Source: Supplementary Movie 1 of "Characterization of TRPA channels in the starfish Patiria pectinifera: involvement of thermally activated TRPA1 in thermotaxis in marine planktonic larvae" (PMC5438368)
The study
The authors built a chamber assay to film how planktonic starfish larvae swim in water with a temperature gradient, and studied two TRPA ion channel genes of this species to ask whether they have a part in any response to temperature.

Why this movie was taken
It is the typical example of the assay with normal larvae, without drug or injection. About 50 four-day-old bipinnaria larvae are spread evenly in a long chamber of seawater, 25 °C at the left end and 20 °C at the right end. The larvae are the small bright objects on a dark background; there is no fluorescent marker. Single panel, the whole chamber in view. In the methods, images were taken every 20 s, and larvae were counted at 0, 30 and 60 min in four equal areas along the chamber. The 5 °C gradient spans about 4.5 cm. No clock or scale bar is printed.

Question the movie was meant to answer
Does the distribution of larvae along the chamber change over time in a temperature gradient, and if so, how?

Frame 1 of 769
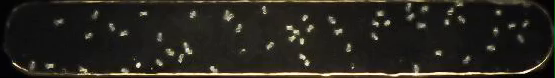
The system is a population of four-day-old bipinnariae, planktonic starfish larvae that swim and feed by beating the cilia of bands looping around the body. The larval nervous system lies close to these bands, and in echinoderm larvae generally, neural signals can change ciliary beating and so alter speed or heading. A larva this small probably cannot measure much temperature difference across its own body, so it may instead compare temperatures over time as it swims. TRPA channels, cation channels that respond to heat or chemical irritants in many animals, are candidate sensors. The assay asks whether such sensing, coupled to the cilia, biases movement between 25 °C water at the left end and 20 °C water at the right, a slope of about 1 °C per centimetre.

At the start, the larvae occupy nearly the whole length of the chamber, as individuals and small loose groups. All four quarters are populated, the warmest perhaps somewhat less than the others, and the extreme warm tip is empty in the close-up. With about 50 animals, such unevenness could simply reflect how they were dispensed. One frame cannot reveal swimming direction, so no temperature preference can be inferred yet; this is the baseline for judging later redistribution.

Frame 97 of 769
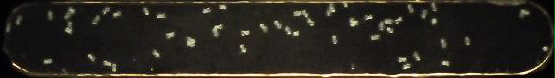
The larvae are actively swimming and remixing, and they have not yet gathered in cooler water. They keep changing position and heading throughout, and larvae reach the warm tip, which was empty at the start. The coldest quarter first fills a little, from about 14 larvae to between 16 and 19 at about two minutes, partly at the expense of the third quarter. Only then does it thin, to about 9 or 10 by seven minutes, while the other three quarters end near their starting numbers or slightly above. A rise followed by a fall is too unsteady to call a preference. The early coolward shift could be swimming, or water settling after the larvae were loaded.

If larvae compare temperature over time, any bias in turning or speed would probably be weak per swim and need many reorientations to show. A row of larvae that lined up near mid-chamber had broken up by this frame, which suggests a chance encounter rather than lasting aggregation. The stretch along one long side at mid-chamber has also emptied, and about 70% of the larvae now lie in the opposite long half. Temperature along the chamber does not readily explain that, so light, tilt or slow circulation may also act on them.

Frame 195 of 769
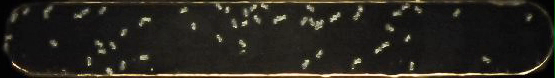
The larvae are now leaving the coldest water, and this is the first shift large enough to suggest a thermal bias. By my rough count the coldest quarter falls from about 9 larvae to about 4, down from about 14 at the start, and it thins gradually rather than in one exodus. That steady course makes chance a weaker explanation than it seemed earlier. The warmest quarter gains about four, from 13 to 17, while the middle quarters hardly change. So the population probably moves along as a whole: leavers enter the third quarter while larvae already farther on reach warmer water.

A mild bias fits: larvae still swim in all directions, and probably turn or slow slightly differently as the water warms or cools. A tight knot of larvae in the middle broke up soon after forming, so mutual attraction looks unlikely. One or more larvae remain near the cold tip, so departure is not universal. Slow water circulation remains possible, and these frames cannot show whether TRPA channels are responsible.

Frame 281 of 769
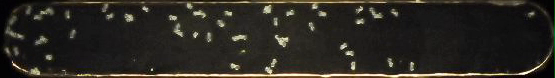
The larvae have now all but abandoned the coldest quarter, which strengthens the case for a bias toward warmth. The few that were still travelling there move step by step into warmer water, and by mid-interval only one is left, about 19 minutes into the assay. No other larva visibly re-enters. That survivor near the cold tip holds almost the same spot throughout, so it is probably stuck or stalled. It is therefore weaker evidence than I took it for that some swimmers stay.

The shift runs through the whole chamber: the third quarter falls from about 20 larvae to 16, the second rises from about 15 to 19 and the warmest from about 17 to 19, with more of these close to the warm tip. Small groups in the middle still form and separate. Probably larvae turn more often when swimming into cooling water, or keep straighter courses when warming. Circulation could also carry larvae warmward, although any return flow should bring some back unless they hold a particular depth, which this view cannot show.

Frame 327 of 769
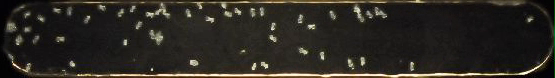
The larvae hold the warm-shifted distribution they had reached, and no free swimmer enters the coldest quarter. Apart from the stalled animal near the cold tip, which only rocks in place, none is seen there. Swimmers at the cold edge of the occupied zone edge back slightly warmward: the third quarter falls from about 16 larvae to 13 or 14, and the two warmer quarters, both near 20, gain about one each. That is barely beyond counting error.

Those edge swimmers shift little between views at first, while larvae in the warmer half mix freely. Cooler, more viscous water may slow their cilia, or they may turn repeatedly as the water cools; either could make the approach to warmth slow. One larva close to the third-quarter boundary never moves, so it too should be discounted as a cold-tolerant swimmer. The lasting absence of re-entry further weakens random wandering, but does not rule out circulation. Clusters keep dispersing, including a short row in the middle, so the new clump in the second quarter is probably chance.

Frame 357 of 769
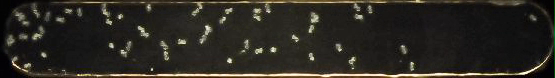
The larvae keep their warm-weighted distribution while still exploring, which fits a bias in swimming better than a strict thermal barrier. By my rough count the warmest quarter rises from about 20 to 23, barely beyond counting error, and no swimmer is seen in the coldest quarter. At the cool edge of the group, though, one larva turns up late in the interval well beyond its neighbours, just short of that quarter. It probably came from a pair seen nearby shortly before. If so, it covered some 2 to 3 mm coolward in 20 s, while its partner went the other way, so cold-slowed cilia seem unlikely to be all that holds larvae back. Whether it now turns around would be more telling.

A second larva, near the cool edge beside a long wall, rotates but goes nowhere, so some of the slowness I attributed to edge swimmers probably reflects stalled animals. The second-quarter clump has dispersed, and a later mid-chamber knot was equally brief, again pointing to chance encounters.

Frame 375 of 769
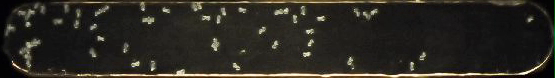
The coolest free swimmer keeps heading coolward and then stops making progress, so larvae can cross the cool edge but do not necessarily press on. This animal, last seen just short of the coldest quarter, advances just past that boundary by mid-interval. It then changes orientation while holding nearly the same place, and any drift back is too small to call a return. It may be turning repeatedly as the water cools, or slowing or sticking; one larva cannot separate these.

A second larva also appears to swim coolward within the third quarter before joining a few others beside a long wall, which argues against steady one-way transport toward warmth. Some animals near the cool edge stay almost in place, so they say little about preference. The warmest quarter creeps up to about 25 larvae as the second falls from about 19 to 16 or 17, so the shift continues. Larvae near the warm tip regroup between views, so the latest cluster there is probably crowding rather than attraction.

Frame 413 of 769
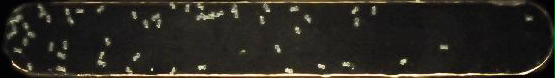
The population keeps its warm bias but is not barred from cold water: two larvae now swim in the coldest quarter, one of them an animal that had been motionless at its boundary for about 17 minutes. Early in the interval the coolest swimmer comes back alongside that stalled larva; in the next view the spot is empty and two larvae are moving coolward. Contact may have dislodged it, or it may have freed itself. The two were close enough together that their identities could be swapped, so either could be the freed one.

One then drifts back warmward into the third quarter. The other continues perhaps a quarter of the way into the coldest section, then backs up slightly and moves away from the long wall. These opposite paths of near neighbours suggest individual steering more than shared flow, and stops and reversals fit weak, repeated reorientation.

The third quarter thins from about 13 to 10 larvae, with little clear change elsewhere, so this supports the bias only modestly. Several larvae there, mainly along one wall, turn but barely travel, perhaps slowed or stuck. The mid-chamber row appears only late, after earlier groupings there changed shape, so chance encounters remain likely.

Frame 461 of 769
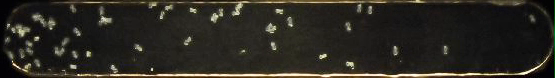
The larvae keep shifting modestly warmward, while the coolest swimmers linger without making headway. By my rough count the warmest quarter goes from about 26 to 30, the second from about 17 to 13 and the third from 10 to 8, each small but all in the same direction. Larvae pack tightly near the warm tip mid-interval, then spread again, so they are probably crowding at a dead end rather than attracting one another.

The larva in the coldest quarter moves back and forth with no lasting progress either way, and the one near its boundary does much the same. Neither is stuck: the colder one travels roughly 1.3 mm between 20 s views, nearly twice as far as its slightly warmer neighbour. Cold-slowed cilia are therefore a poor explanation for its failure to leave, and frequent turning is a better one. Such hovering also argues against strong warmward flow there.

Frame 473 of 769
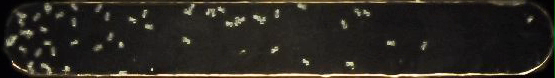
The coolest swimmer now makes headway toward warmth, so it had not lost the ability to leave cold water. It moves warmward, slips back a little, then makes its longest step warmward, ending just inside the coldest quarter. This suggests repeated reorientation with a net bias, though one brief track is weak evidence. Its neighbour near the boundary only hovers, so shared warmward flow is a poor explanation.

Farther in, a larva leaving a mid-chamber group probably swims coolward into the third quarter and then reverses, while another beside the opposite wall drifts warmward. Two larvae in the second quarter turn or shift slightly but hardly travel, so lingering there cannot be blamed on cold-slowed cilia.

The warmest quarter still holds about 30 larvae. Their clumps near the tip and wall form and loosen, again suggesting crowding rather than lasting attraction.

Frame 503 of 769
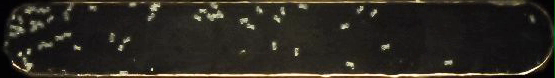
The population stays warm-weighted with little net redistribution, so bias toward warmth and random dispersal may be close to balance. By my rough count the warmest quarter still holds nearly 30 larvae, the second about 14 and the third 7 or 8.

The coldest swimmer weakens my last note, where I read headway toward warmth: it now goes coolward, turns back, then works farther into the coldest quarter, partly along a long wall. That earlier run was probably just one leg of a wandering path. Most third-quarter larvae, including those near the opposite wall, reorient but barely travel, while larvae near the warm tip rearrange completely between views. A few in the second quarter linger too, so temperature is not the only influence.

If larvae simply swam more slowly in the cold, with undirected turning, they should accumulate there. Their warm accumulation therefore points toward biased turning or heading, although circulation remains possible. A dense clump at the warm corner soon loosens, consistent with transient crowding.

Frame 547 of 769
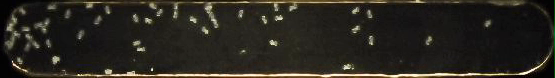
The larva long stalled near the cold tip finally breaks away and swims warmward, so it was stalled but not permanently stuck. It only rocks in place for about the first two-thirds of the interval, after some 26 minutes or more at that spot. Then it takes much longer steps, up to about 1.7 mm in 20 s, and ends about midway through the coldest quarter. Its cilia can evidently still drive travel in near-20 °C water. It may have been loosely adhered or weakly beating, so its release need not be a thermal response. It is the second long-stalled larva to free itself, and the earlier one appeared to move coolward on release.

The other coldest swimmer works back toward the third-quarter boundary. Both animals move warmward together for one stretch, which could suggest flow, but then one continues while the other slips coolward, which fits individual steering better.

Elsewhere the distribution holds: the warmest quarter keeps roughly 28 larvae and the second about 14. Several third-quarter animals still mostly turn in place. At the warm corner a brief ring of larvae disperses within a view or two, again consistent with crowding.

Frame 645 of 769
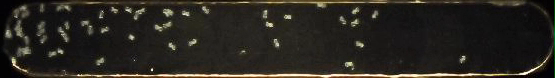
The larvae edge further toward warmth, and the swimmer nearest the boundary finally leaves the coldest quarter. It does so by trial and error: for about four minutes it zigzags around the boundary, slips into the third quarter and back more than once, then stays on the warm side and joins the lingering group there. The recently freed larva hovers, drifts coolward, moves warmward, slips back, then moves warmward again, for only about 2 mm net. As before, warmth seems to bias a wandering path rather than dictate it. A mid-chamber animal also swims coolward into the third quarter and along a wall, where it then stalls, making uniform flow a poor explanation.

By my rough count the warmest quarter rises from about 28 to 31 and the second falls from about 14 to 11 or 12, with the cooler part of the second emptying; this is still near counting error. About five third-quarter larvae turn but hardly travel throughout, so they probably reflect slow or adhered animals more than a preferred temperature. Warm-tip and second-quarter clumps loosen again.

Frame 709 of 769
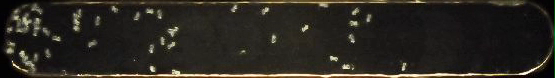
The last free swimmer in the coldest quarter now leaves it, the clearest single-animal move toward warmth in this interval. The larva I described last time as wandering covers about half a centimetre in five minutes, or roughly half a degree if the gradient is even. It does not go straight: it makes little headway in the first minute, slips back coolward several times, hovers at the boundary, then crosses late. It also weaves from side to side, which suggests repeated course corrections with a warmward bias rather than a straight escape.

Its path does not look like simple transport by flow. A mid-chamber larva probably crosses coolward into the third quarter at the same time, and another there moves warmward, then apparently reverses, though close passes leave identities uncertain. Several third-quarter animals still turn almost in place.

Overall the distribution barely changes: about 30 larvae in the warmest quarter, 12 in the second and 8 or 9 in the third, counting the newcomer. The warm end therefore seems near a balance between biased arrival and random departure. Its dense groups keep rearranging, so the larvae are crowded but not bound together.

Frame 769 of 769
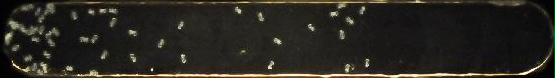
The larvae end with a clear warm bias: by my rough count 34 to 38 are in the overlapping crowd of the warmest quarter, 7 or 8 in the second, 8 in the third and none in the coldest, compared with all quarters populated at the start. The rise from about 30 comes mainly from second-quarter larvae near the boundary that cross in ones and twos, so the balance I inferred last time may have been premature.

The last larva to leave the coldest quarter makes its longest warmward step first, slows, then hovers among the lingering group. Its run therefore relaxes into local turning. Two third-quarter larvae meet, travel warmward together, then part. One just enters the second quarter while the other heads back coolward, which again fits individual steering better than shared flow.

Repeated turning biased by temperature change remains the likeliest mechanism. This movie alone, without a uniform-temperature comparison or any TRPA manipulation, cannot exclude circulation or identify the sensor.

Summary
Bipinnariae swim with ciliary bands, whose beating is under nervous control in echinoderm larvae generally. Here their movement became biased toward warmth while individuals kept wandering. The movie holds 180 successive images, an hour at the 20 s interval. At frame 1 all four quarters were occupied, with about 14 larvae in the coldest. That quarter first rose to between 16 and 19 at about two minutes, then thinned to about 10 by frame 97 (7 min) and 4 by frame 195 (15 min). By about 19 minutes it held only one stalled animal. Occasional swimmers re-entered it, from about 28 minutes and clearly at frame 413 (32 min), and the stalled larva swam off just before frame 547 (42 min). The last free swimmer left by frame 709 (55 min). The warmest quarter rose from about 10 larvae at the start to about 20 at frame 327, 28 at frame 547 and 34 to 38 at frame 769. The average position moved nearly 1.4 cm warmward over the hour, slow beside individual steps of about 1 mm in 20 s. Larvae probably reorient repeatedly, with turning or heading biased by temperature change over time. Groups loosened quickly, so attraction between larvae looks unlikely.

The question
Yes, the distribution changes: larvae spread along the chamber accumulate toward 25 °C and vacate the 20 °C end. Frame 1 against frame 769 shows this clearly, from about 10, 14, 18 and 14 larvae to roughly 36, 7, 8 and 0, warmest to coldest quarter. Frame 281 shows early cold depletion, and frames 413 and 547 show that cold water remained accessible. In the paper's companion movie without a gradient, larvae stay spread over all four quarters for the hour, so warm-end packing is not simply what the chamber does. A reversed gradient would still be needed to exclude an end preference, and circulation driven by the gradient itself is not excluded, although neighbours often moved in opposite directions. For most of the hour about two thirds of larvae also lay in one long half of the chamber, which temperature along its length does not explain. TRPA involvement is not tested here. Larvae in the companion TRPA1-morphant movie do not pack at the warm end, but by my count neither do those in the single rescue movie, so single movies do not settle it.

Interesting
First, the larvae pack into the warmest end rather than at an intermediate temperature. Their preferred temperature may be at or above 25 °C, or they may collect at a dead end. I am sure of the packing, unsure of the cause. In the companion 26–36 °C movie nearly all larvae vacate the hottest quarter, so they do not simply collect at the warmer end of any gradient. A 22–30 °C gradient could locate the turnover.

Second, about eight larvae remain in the third quarter at the end, and several there turned without travelling over many views. They could be weak or adhered, or less temperature-sensitive. Two other larvae stalled for some 17 and 26 minutes later swam off, so stalling is reversible. I am fairly sure they linger, but not that they are always the same animals. Retesting them individually in uniform water and in a new gradient would help.

Third, cold-side swimmers often reverse, and leave the coldest quarter only after zigzagging around its boundary. One of them moved about twice as far per view as a warmer neighbour, so slow cilia do not explain its lingering. This suggests biased reorientation rather than direct steering; confidence is low to moderate, from few tracks. Tracking turn rate and speed in three dimensions during imposed warming and cooling, with ciliary imaging, could test it.

